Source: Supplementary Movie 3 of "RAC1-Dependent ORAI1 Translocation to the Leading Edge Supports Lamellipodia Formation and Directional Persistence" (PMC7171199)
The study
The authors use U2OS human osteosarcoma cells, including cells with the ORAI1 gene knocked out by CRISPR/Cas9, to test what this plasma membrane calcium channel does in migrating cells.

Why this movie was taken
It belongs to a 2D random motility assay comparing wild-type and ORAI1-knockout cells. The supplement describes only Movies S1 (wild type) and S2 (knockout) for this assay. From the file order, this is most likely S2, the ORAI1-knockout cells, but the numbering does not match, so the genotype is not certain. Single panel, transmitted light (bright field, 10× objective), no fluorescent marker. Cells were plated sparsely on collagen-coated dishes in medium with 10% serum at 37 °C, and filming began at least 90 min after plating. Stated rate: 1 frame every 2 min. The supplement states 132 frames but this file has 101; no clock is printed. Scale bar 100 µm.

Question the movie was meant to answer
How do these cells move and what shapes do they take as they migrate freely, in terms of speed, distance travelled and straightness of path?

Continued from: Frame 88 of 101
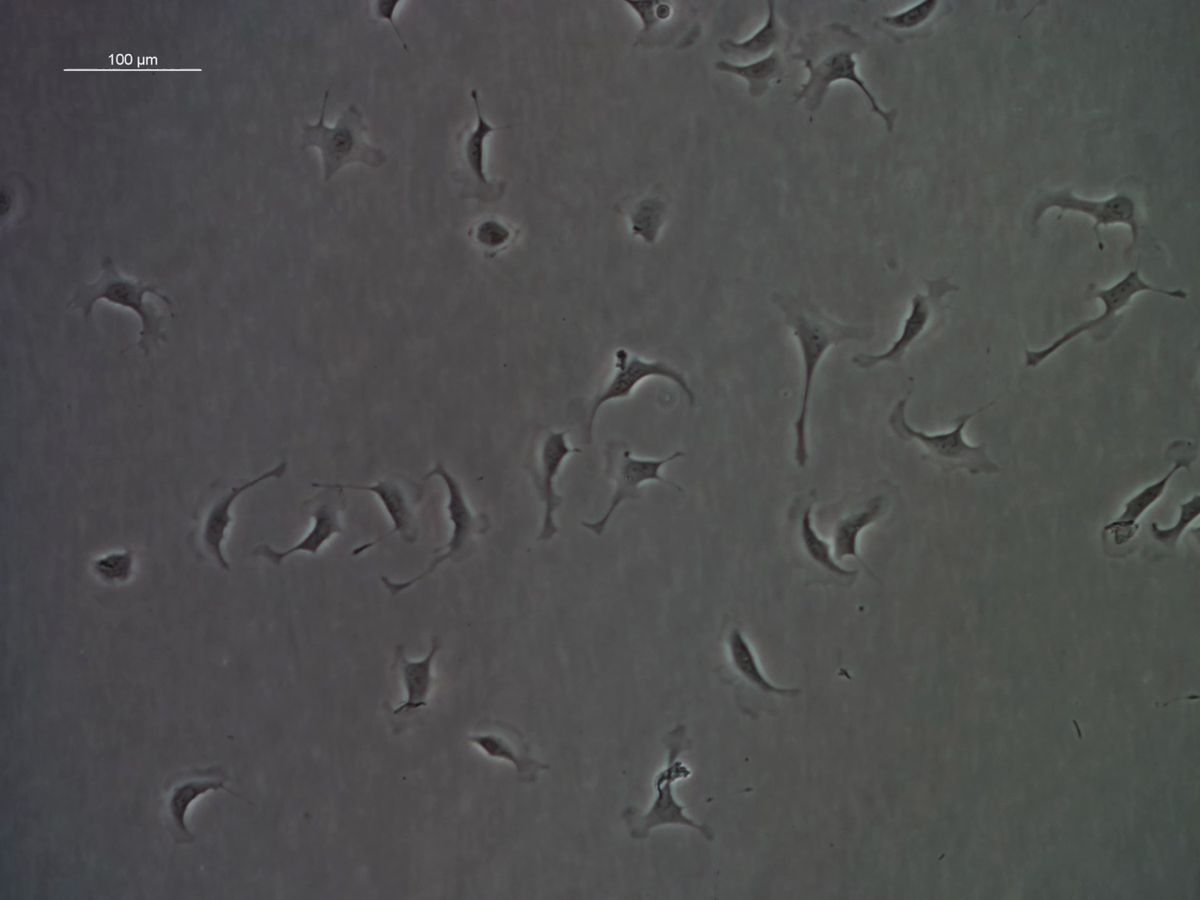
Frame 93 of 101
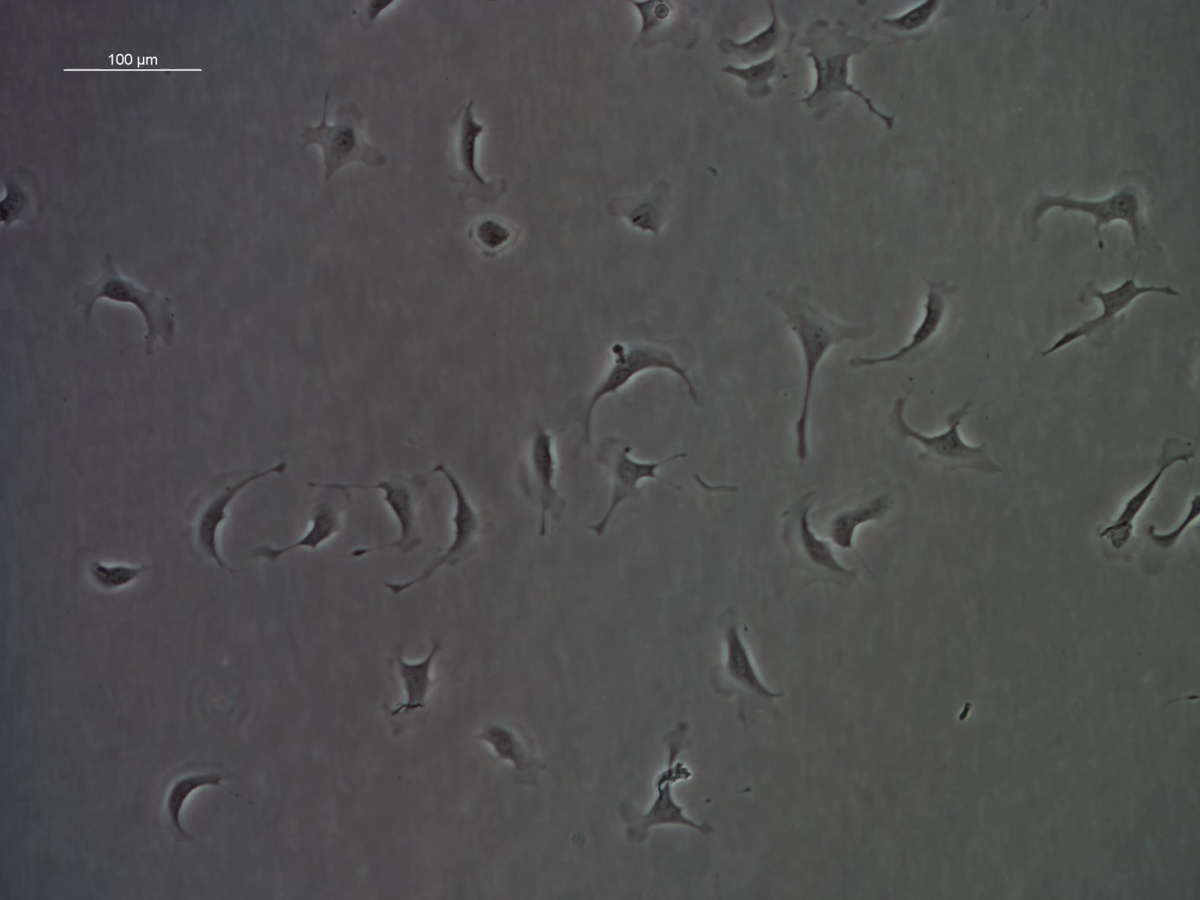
The long-anchored upper-right cell at last begins to free its old foot: between about frames 91 and 93 the foot collapses to a point and draws in roughly 10 µm. Its body hardly moves, so traction has probably not yet been converted into travel. The lower-right spindle instead shortens gradually, its previously stuck tip sliding in about 10 µm while the body broadens and lamella persists opposite. Slow sliding suggests steady adhesion turnover; the foot's faster collapse fits bonds yielding to myosin II tension.

The cell beside the central crescent loses its side point by about frame 90 and becomes a smoother spindle with lamella along one flank, so its front is being reassigned again as the body moves about 10 µm. The once round-bodied cell at centre-right also moves about 10 µm, into lamella on what was its rear side, leaving a long tail behind. It has therefore reversed its early direction. The isolated left cell lengthens and extends a point, making transient contraction the likelier cause of its rounding.

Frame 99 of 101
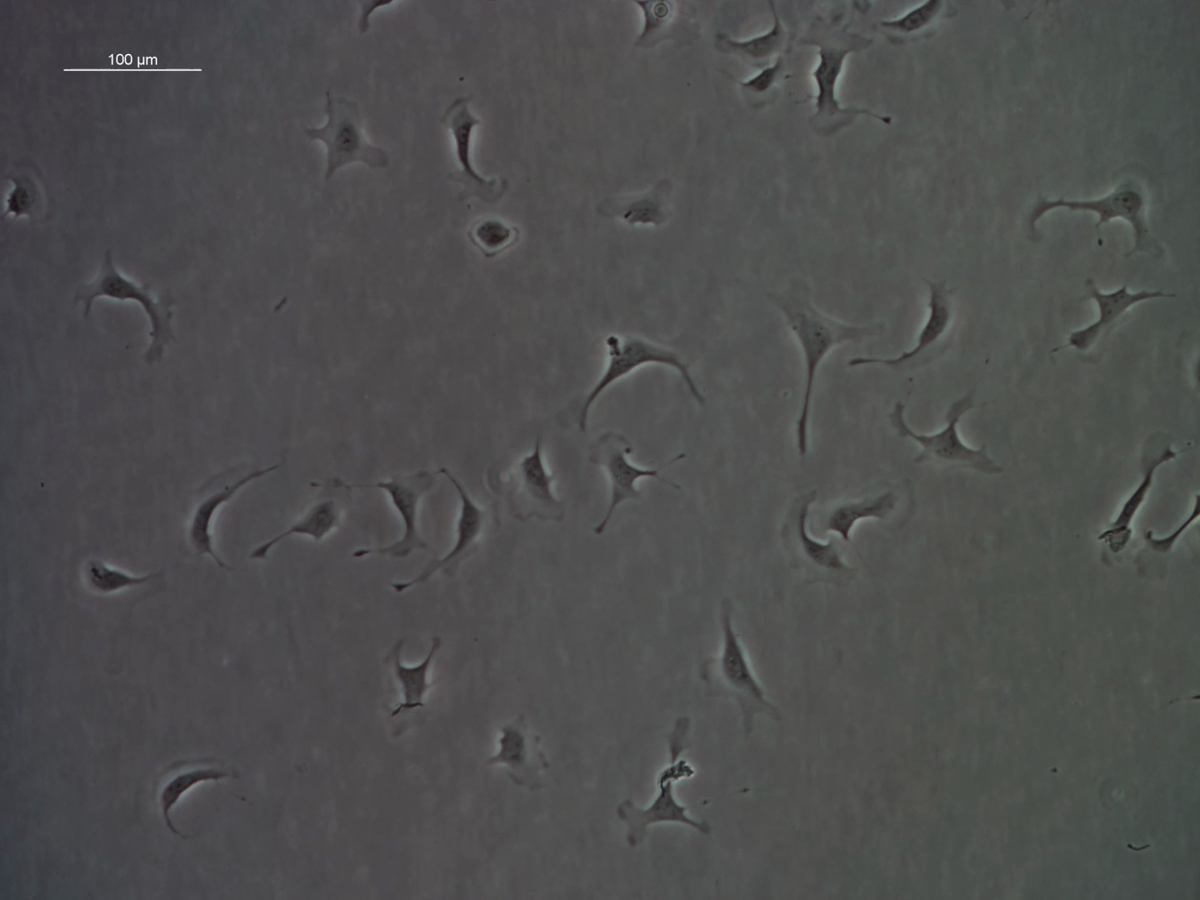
Rear release continues, and where a lamella lies opposite, the body follows. The spindle beside the central crescent steadily loses its lower tail while lamella spreads along its left and lower sides; its body moves about 10 µm, leaving a triangular cell with a broad new front. The upper-right cell draws in most of its stretched tail, shortening abruptly between frames 94 and 95. By frame 99 its old neck is a thick lobe ending in a fine strand, and the body has moved 7 to 10 µm toward it while the opposite arm stays extended as a thin tail. Stored myosin II tension probably returned cytoplasm to the cell, and the reversal continues.

The isolated left cell shows clearer polarity, drawing out a tapered process with a small spread end as its body shifts about 4 µm the other way, which further supports transient contraction. Near the top, the formerly crescent-shaped reversing cell pulls its flanks into a waist and keeps lamella at both ends. The rounded cell at upper left neither spreads nor divides. Persistent travel is still limited to some cells, and genotype cannot explain that without the matching wild type.

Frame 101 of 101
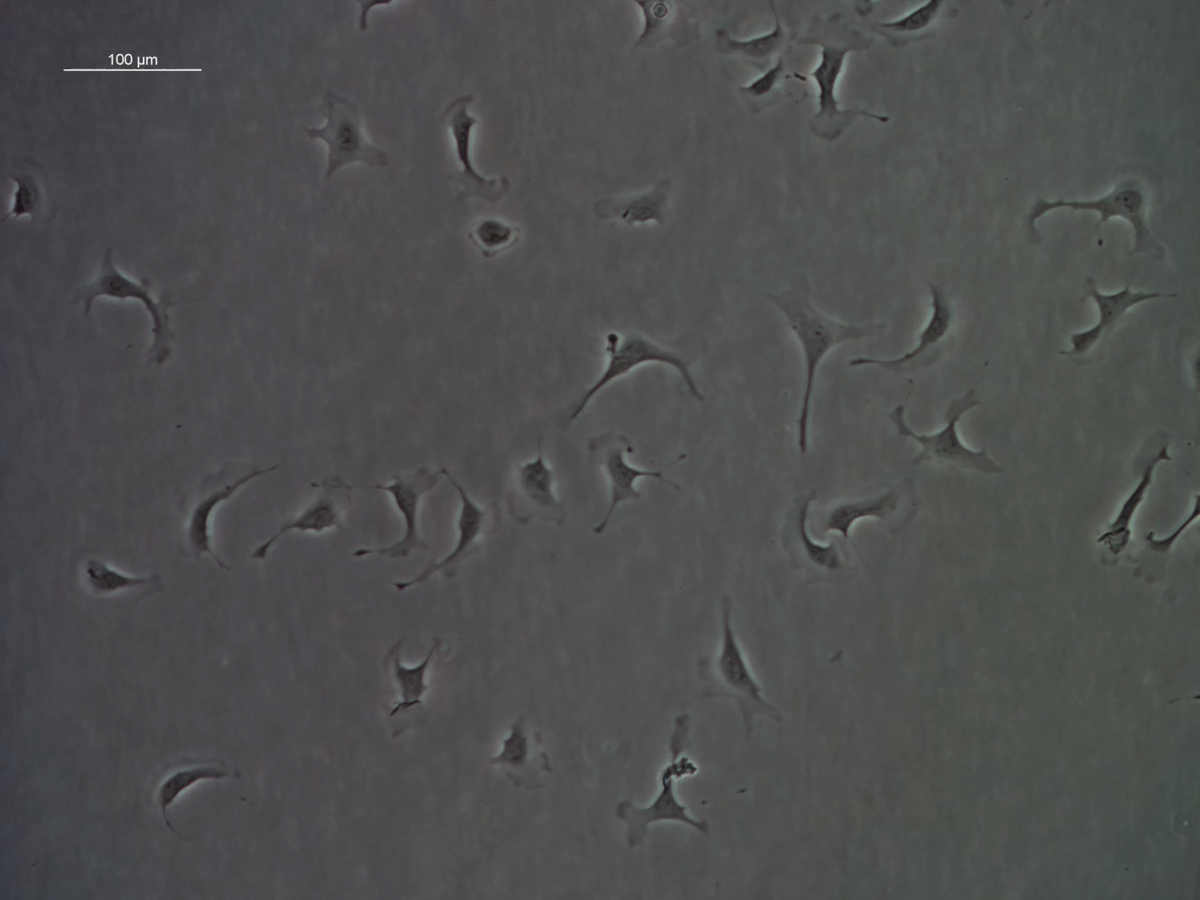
In these last four minutes, rear release continues on a small scale. The triangular cell beside the central crescent pulls in its upper point by roughly 10 µm over both intervals, leaving a faint strand that is probably a retraction fibre. Lamella persists on its lower and left sides, opposite the retracting point, supporting its new front, but the body has moved only about 3 µm. The central crescent's left leg straightens as its tip swings outward by about 10 µm, suggesting that a curved foot slipped from its adhesion. The upper-right cell loses most of its remaining fine strand, again without clear advance.

The cell now fully in view at the left edge is already polarised, moving a few micrometres inward with a smooth broad lamella ahead of a concave rear. The rounded upper-left cell remains undivided.

Over about 200 minutes, these cells can polarise, contract and release, but fronts often switch or compete, which probably limits persistence. Relating that to ORAI1 requires tracks from both genotypes.

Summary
U2OS cells crawl mostly singly here by pushing out a thin lamella, gripping collagen and contracting a thicker rear, probably through branched actin, integrins and myosin II. At the start, several cells were spread all around the nucleus. By 200 min most had concave edges, tails or several anchored arms.

Tails often stretched for minutes and then failed quickly. The three-armed cell lost about 30 µm of arm between roughly 12 and 16 min, and the cell beside the central crescent lost a similar length, mostly near 80–84 min. Release carried a body forward mainly when a lamella was already in place, as in the bottom-centre cell (110–118 min). Otherwise the cell became compact and then re-spread.

Fronts were often reassigned. The long cell near the top spread lamella along its old neck from about 34 min and then moved that way until about 150 min. The upper-right cell did the same more slowly, keeping its old foot attached until about 180 min, and the round-bodied centre-right cell turned back after about 120 min. The upper-centre crescent alternated between one and two fronts.

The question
Answered for this field, not for the genotype. Tracks of 26 cell bodies give a median path speed near 0.34 µm/min and a median net distance of 30 µm in 200 min (middle half 14–48 µm), if the 2 min interval is right. Straightness (net over path) has a median of 0.5 but varies widely: eight cells exceed 0.7 and ten stay below 0.3. The central cell ends about 75 µm away; the upper-left, isolated left, bottom-centre and small upper-centre cells loop back to within about 25 µm of their starts. The cells switch among crescents, spindles, waisted and many-armed forms (frames 1, 22, 55, 82, 101).

In the paper's Supplementary Movie 1, listed as wild type, cells over the same number of frames were faster (about 0.5 µm/min), went further (median 60–70 µm) and were somewhat straighter (0.64–0.68). The shapes overlap. That fits this movie being the knockout, and earlier work found ORAI1-knockout U2OS cells with less ruffling and slower wound closure, rescued by ORAI1 (PMC5428229). But it is one field each, the other field is more crowded, and this genotype is inferred, so it cannot establish an ORAI1 effect.

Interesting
1. The upper-right foot stayed attached for about 180 min, apparently without a nucleus. It narrowed after about 100 min while lamella grew from it along the neck, and the body later followed. I am confident of the sequence but not of the cause. Store-operated calcium entry has been linked to rear adhesion disassembly (PMC8158756); imaging paxillin together with calcium, with ORAI1 re-expressed or calpain inhibited, would test whether it sets release here.

2. Many of the straightest tracks belong to cells that began beside a neighbour. Three members of the left cluster moved 50–58 µm outward while the cell between them ended near its start, and the tethered cell's neighbour moved about 70 µm. Contact inhibition could set and hold their direction, or shared starting polarity could. I am moderately sure, from few cells. Comparing tracks of plated pairs and of singles would test it.

3. All-round spread cells became rare as arcs and tails increased (frame 1 versus 101), and Supplementary Movie 1 shows a similar trend by eye. Spreading may still have been maturing into contractile polarity, or illumination stress may contribute. I am moderately sure, because shapes were not counted. Scoring shape against time since plating, with reduced light and with mild myosin inhibition, would separate these.

4. Some cells pick up dark debris and keep it: the cell below the left cluster meets a rod by frame 9, the three-armed cell a dot at frame 6, just before its arm collapsed, and the small upper-centre and isolated left cells rods by frame 37. The central cell carries a clump throughout. This could be surface adhesion or uptake. Retention is fairly sure, uptake unknown. Coated beads with an outside-only stain and confocal imaging would distinguish them.

